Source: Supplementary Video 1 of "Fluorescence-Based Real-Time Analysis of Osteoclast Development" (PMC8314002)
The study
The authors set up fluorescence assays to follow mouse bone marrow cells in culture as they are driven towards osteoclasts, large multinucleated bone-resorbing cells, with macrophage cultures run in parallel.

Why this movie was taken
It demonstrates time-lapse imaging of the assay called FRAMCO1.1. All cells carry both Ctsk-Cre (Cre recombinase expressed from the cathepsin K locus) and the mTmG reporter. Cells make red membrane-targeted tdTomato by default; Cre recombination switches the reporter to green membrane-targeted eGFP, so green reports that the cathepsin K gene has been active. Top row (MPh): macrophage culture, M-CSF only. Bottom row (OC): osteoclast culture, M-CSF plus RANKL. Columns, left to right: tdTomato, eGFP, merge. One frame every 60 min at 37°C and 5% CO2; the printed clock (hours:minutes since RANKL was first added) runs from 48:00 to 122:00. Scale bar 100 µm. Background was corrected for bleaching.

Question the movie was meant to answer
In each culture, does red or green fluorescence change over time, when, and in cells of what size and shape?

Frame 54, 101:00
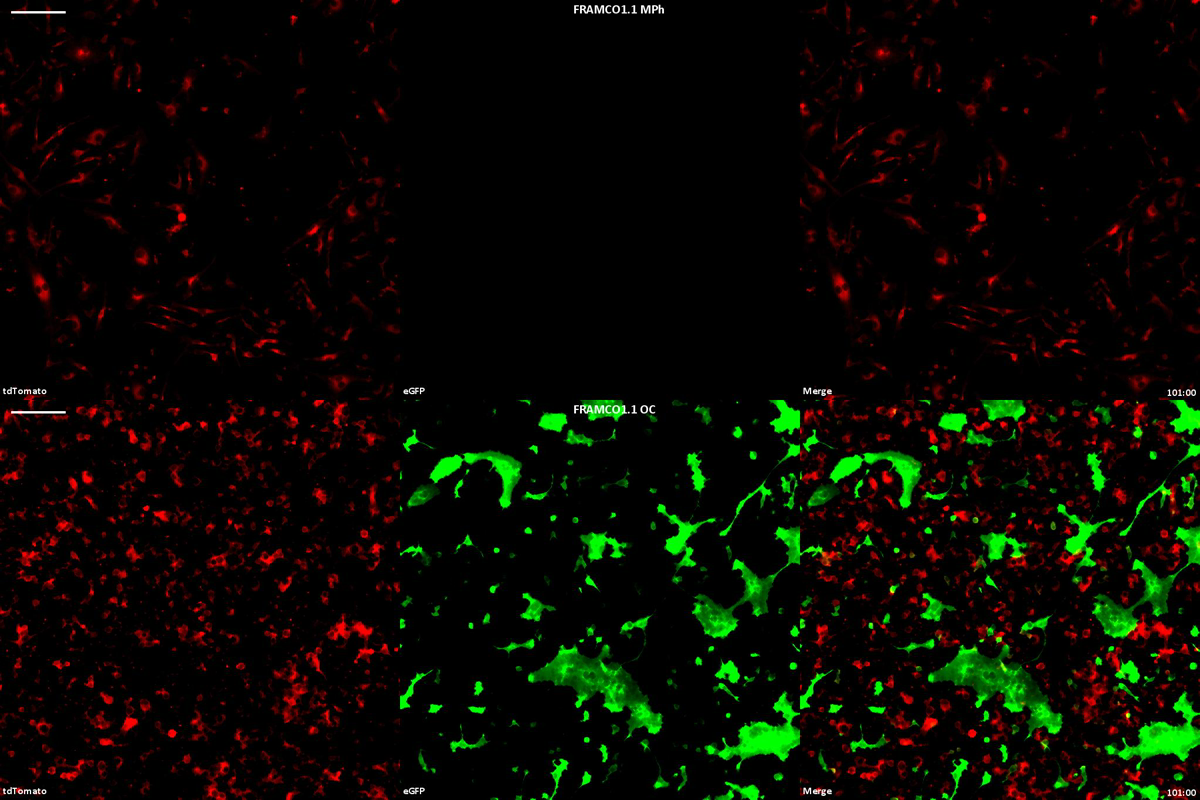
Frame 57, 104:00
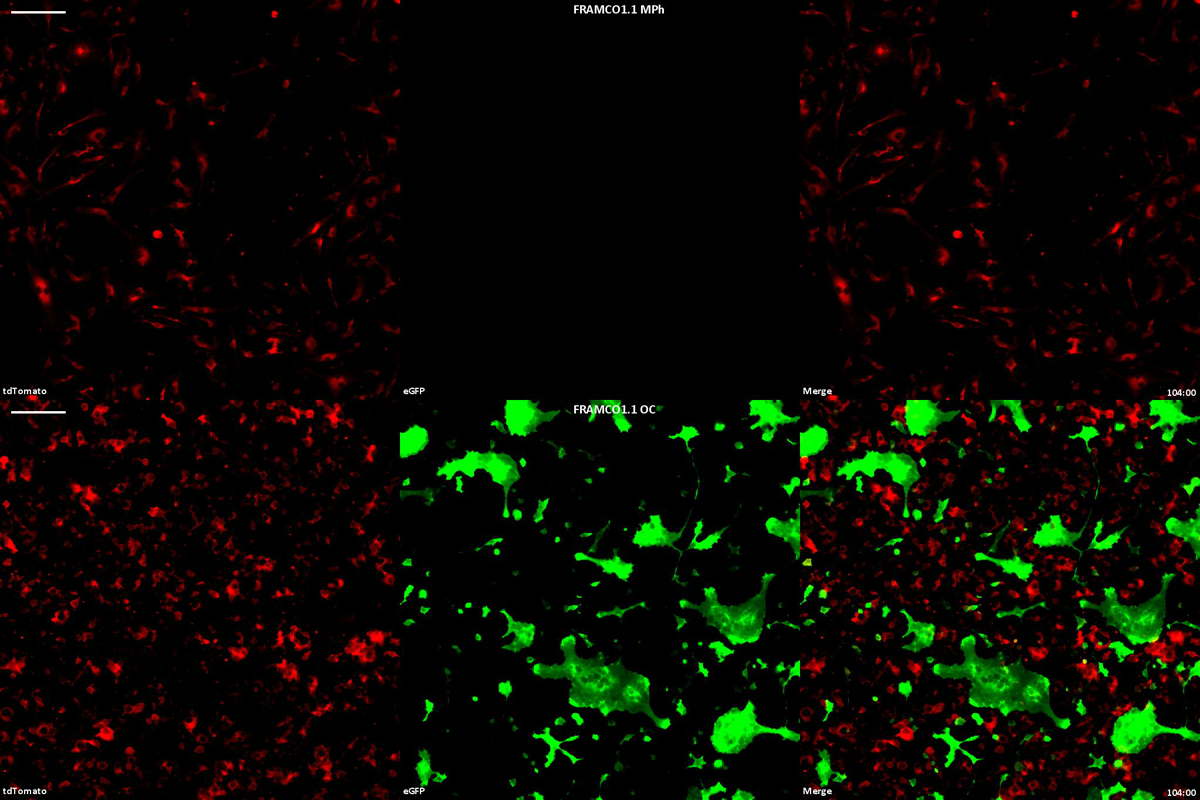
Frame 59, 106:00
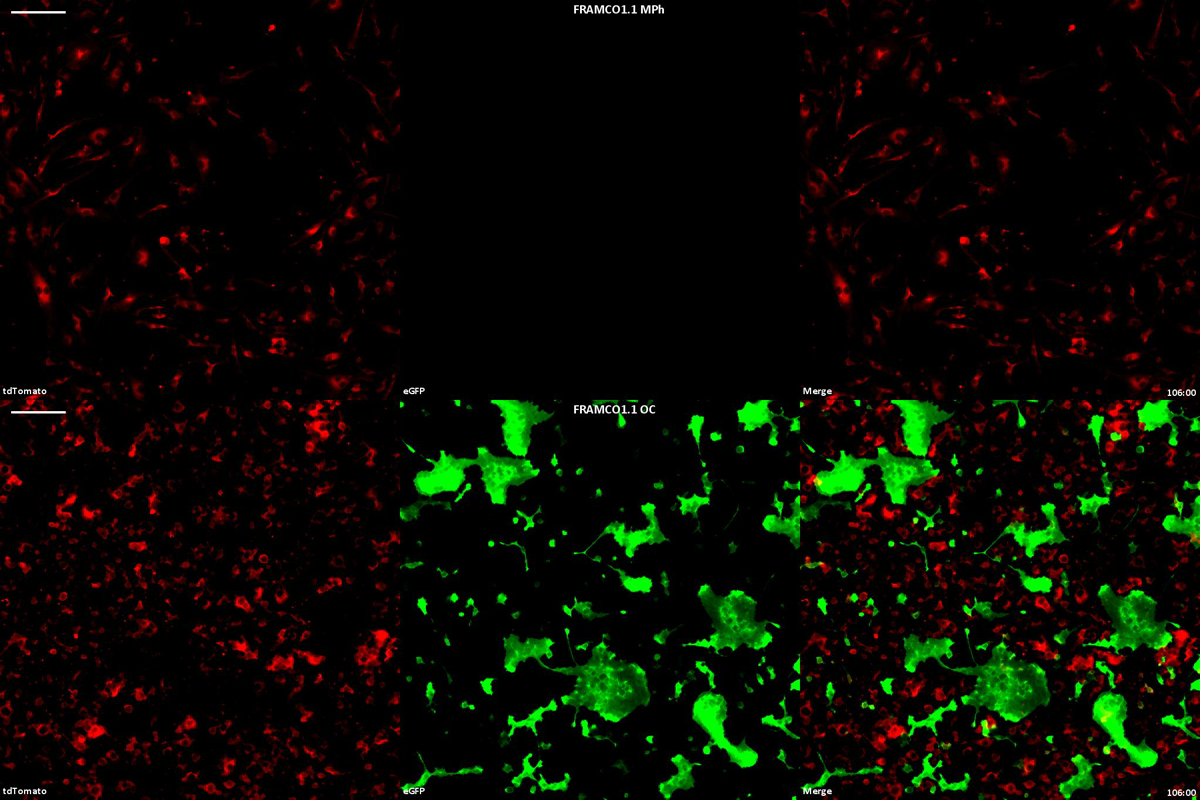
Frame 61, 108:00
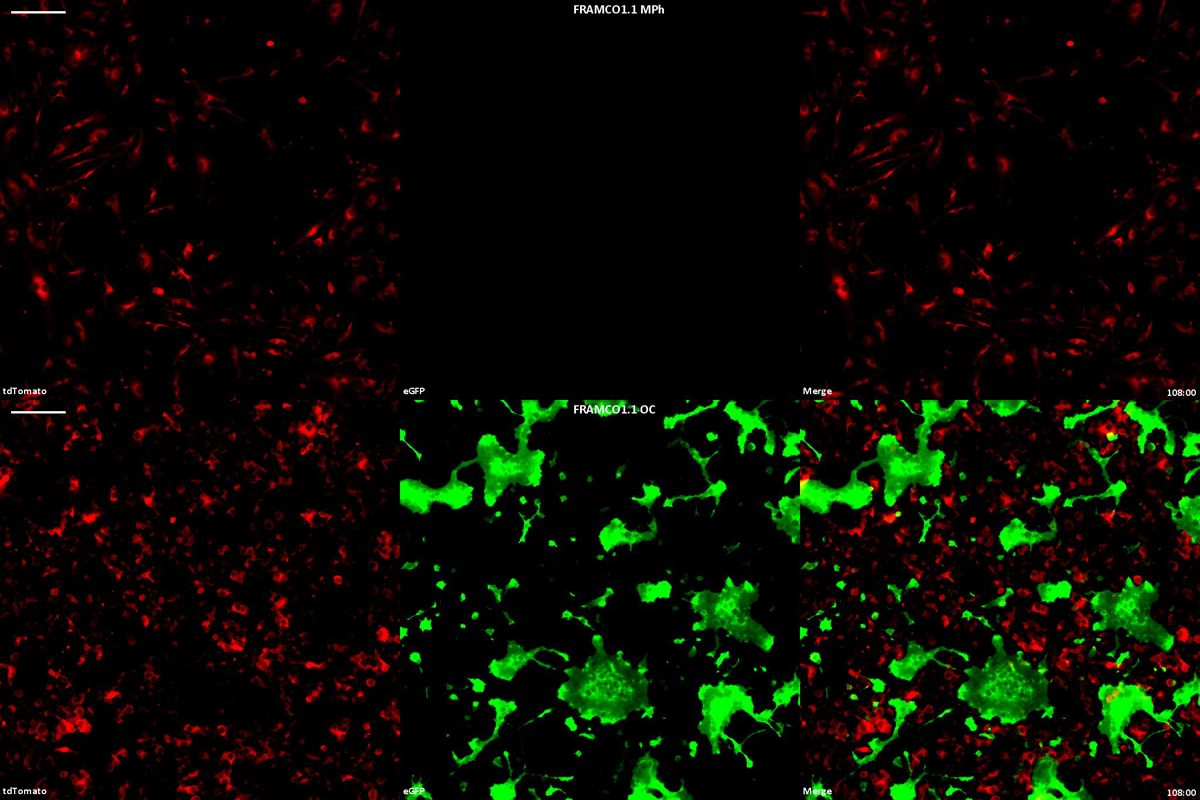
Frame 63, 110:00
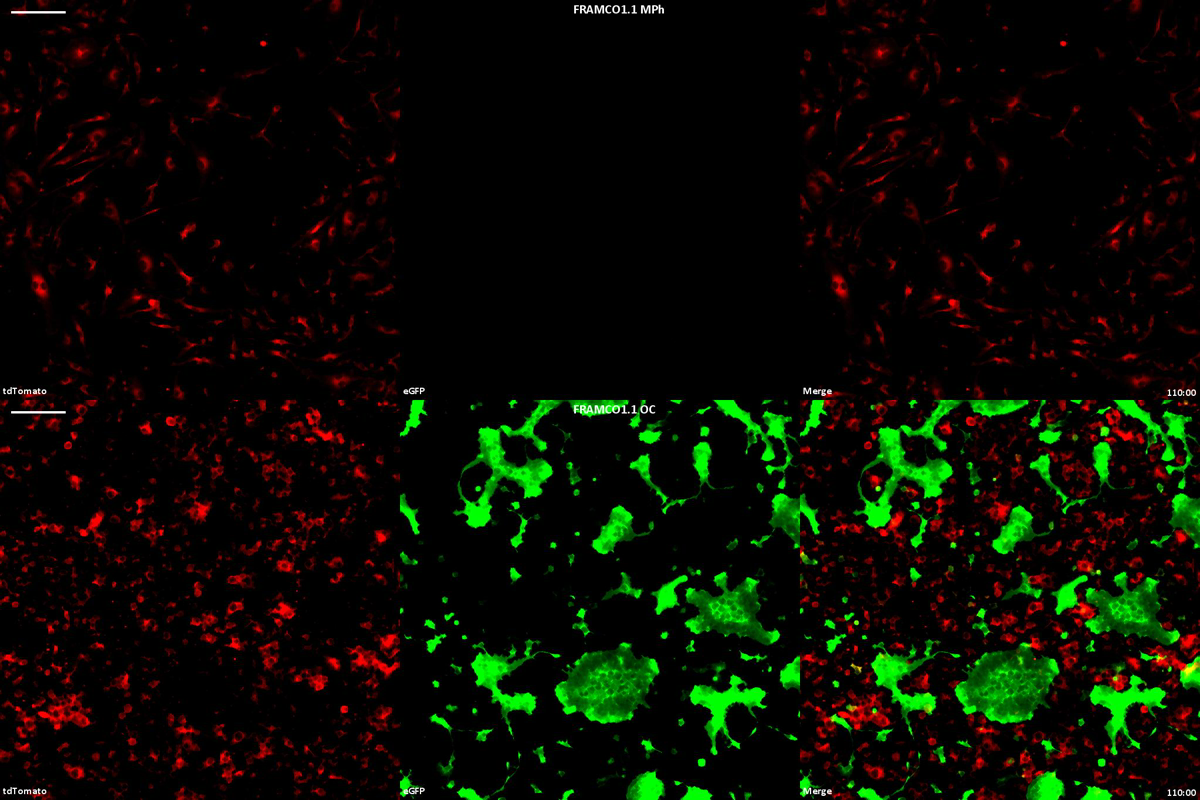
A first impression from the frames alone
Unswitched tdTomato cells persist in contact with fusing giants, which show little tdTomato. Seen: many small tdTomato-only cells remain to 122 h. A bright patch of them lies next to the right-hand giants for about 20 h, while those giants make broad contacts with eGFP cells. Most giants show faint or no tdTomato. Established: fusion with an unswitched cell should deliver membrane tdTomato. Inference: fusion may favour partners that have already activated cathepsin K, or these cells may be a RANKL-refractory subset. Alternatives are dilution of tdTomato in a large membrane, display saturation by eGFP, and recombination of incoming nuclei by the giant's Cre.

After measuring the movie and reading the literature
Red cells linger beside mostly green osteoclasts
Many cells that never switched on the cathepsin K reporter stay beside growing osteoclasts, but the osteoclasts' low red signal cannot show that they refuse these cells, because the assay can hide a red contribution.

Whether giants refuse unswitched cells could not be tested: that needs tagged red-cell nuclei, fusions counted per contact, and z-stacks. None exists here.

What is seen is simpler. Cells given RANKL convert unevenly. Those activating cathepsin K turn green and build the giants; many others stay red to the end. Red-only peaks do not decline (194 at frame 1, 231 at frame 73), although peaks also rise in the macrophage panel. Bright red is modestly concentrated beside giants, 1.35-fold, in 22 of 22 frames of one field; cells pushed aside by spreading giants would do this. The right-hand patch is not special: similar clusters form at the left, and its cells cannot be followed hour to hour.

Red inside giants is below the shifted-image value in 35 of 35 frames. Yet three giants show red patches for a few hours. In the left cell red falls about eightfold in three hours, then rises slightly. That could be overlap, engulfment or fusion; in frames 48-49 the overlap is almost at chance.

Can low red be read as no red partners? Not safely. Cell-free gaps and giants both have median zero, so dim signal may be clipped. Cre-free giants in Figure 2 are dim across their centres. In Video 3, one followed green giant has median red zero although it must have received an mTmG donor. This control is limited: red was 12-19 in that object until it parted from a redder cell, which stayed at 33-49, so part of the fall is separation. Video 2 giants keep red, so heavy red uptake should often be visible. A preference for switched partners thus remains plausible, about even odds, and unmeasured.

The source paper already reports green areas largely devoid of red, shows remaining red cells in Figures 2 and 3, plots incomplete conversion in Figure 4F and finds nearly 40% of nuclei in green objects in Figure 10C. It proposes that osteoclast gene expression precedes and is required for fusion. Figures 1, 5, 7-9, 11 and the Supplementary Figure 1 image were not opened. Partner selectivity by maturation is an existing proposal (PMC4048669); reviews of founder/follower work say less stimulated cells can fuse.

Verdict: the scene is real and already in the paper. Partner exclusion and RANKL refractoriness are untested. What is left is a minor lead: three brief red episodes of unknown cause.

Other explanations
1. Giants prefer cathepsin K-active partners (about 50% that some preference exists; can coexist). For: red in giants is below chance in 35 of 35 frames, while red cells lie beside them; Videos 2-3 show donors' red can be visible. Against: low red is also expected from displacement and dilution; 0 fusions were scored by partner type; partners may switch before fusing; reviews report fusion with unstimulated followers.
2. Red cells are a stable RANKL-refractory subset (about 20%). For: red-only peaks do not decline to frame 73. Against: proliferation and late differentiation fit; yellow small cells still appear late; macrophage peaks rise too. No refractoriness test.
3. Incomplete recombination in cathepsin K-expressing cells (about 25% as contributor). For: TRAP-stained small cells in Figure 2. Against: not matched to red cells.
4. Proximity enrichment is packing by spreading giants (about 60%). For: effect only 1.35-fold; red gathers in embayments. Against: bright ring alone cannot exclude adhesion; not tracked.
5. Green saturation hides red (<5%). Against: a check.
6. Display floor clips dim red (about 60% as contributor). For: floor and giant median are both 0. Against: raw data absent, so unproven.
7. Red episodes in giants are overlap or engulfment rather than fusion (about 60%). For: three episodes, rapid fall, rebound at frame 74, near-chance level in frames 48-49. Against: diffuse yellow in the left cell rather than discrete red cells.

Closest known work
Nearest: PMC8314002 (source, opened). Same: green giants devoid of red, many unswitched cells, gene expression proposed to precede fusion. Left as new: only three transient red episodes in giants, unexplained.
PMC6033910, Li 2018 (opened, passages). Same Ctsk-Cre and mTmG tools; reports green and yellow (double-positive) fused cells. Differs: no partner choice by cathepsin K in the passages read; double-positive cells already known.
PMC4048669, Hobolt-Pedersen 2014 (opened, abstract passage only). Same idea: partner selectivity based on maturation stage and fusion factors. Differs: fusion-factor staining, not a cathepsin K reporter.
PMC7589811, 2020 review (opened, passages). Multinucleated cells chose a mononucleated partner in 70% of fusions; cites founder/follower and quiescent-precursor work.
PMC7554939, 2020 review (opened, passages). Describes founders as 2.4% of RANKL-stimulated cells fusing with majority followers, which goes against strict exclusion of less mature cells.
Levaot 2015 was known only through these reviews and its title. PMC6221100 seen in search only.

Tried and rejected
Green saturation masking red: rejected. Uniform absence of red in giants: rejected by patches that the same measure scores as 0 in other frames. A unique right-hand patch: rejected. Automatic tracking of the right-edge and left giants jumped to other cells, discarded; left redone with hand-set positions, with frame 75 dropped because it merged into an 8,348 px object. Smooth red clearing in the Video 3 giant: withdrawn, since the object merges and parts from a redder cell. Videos 2 and 3 as a test of cathepsin K-based choice: rejected on genotype.

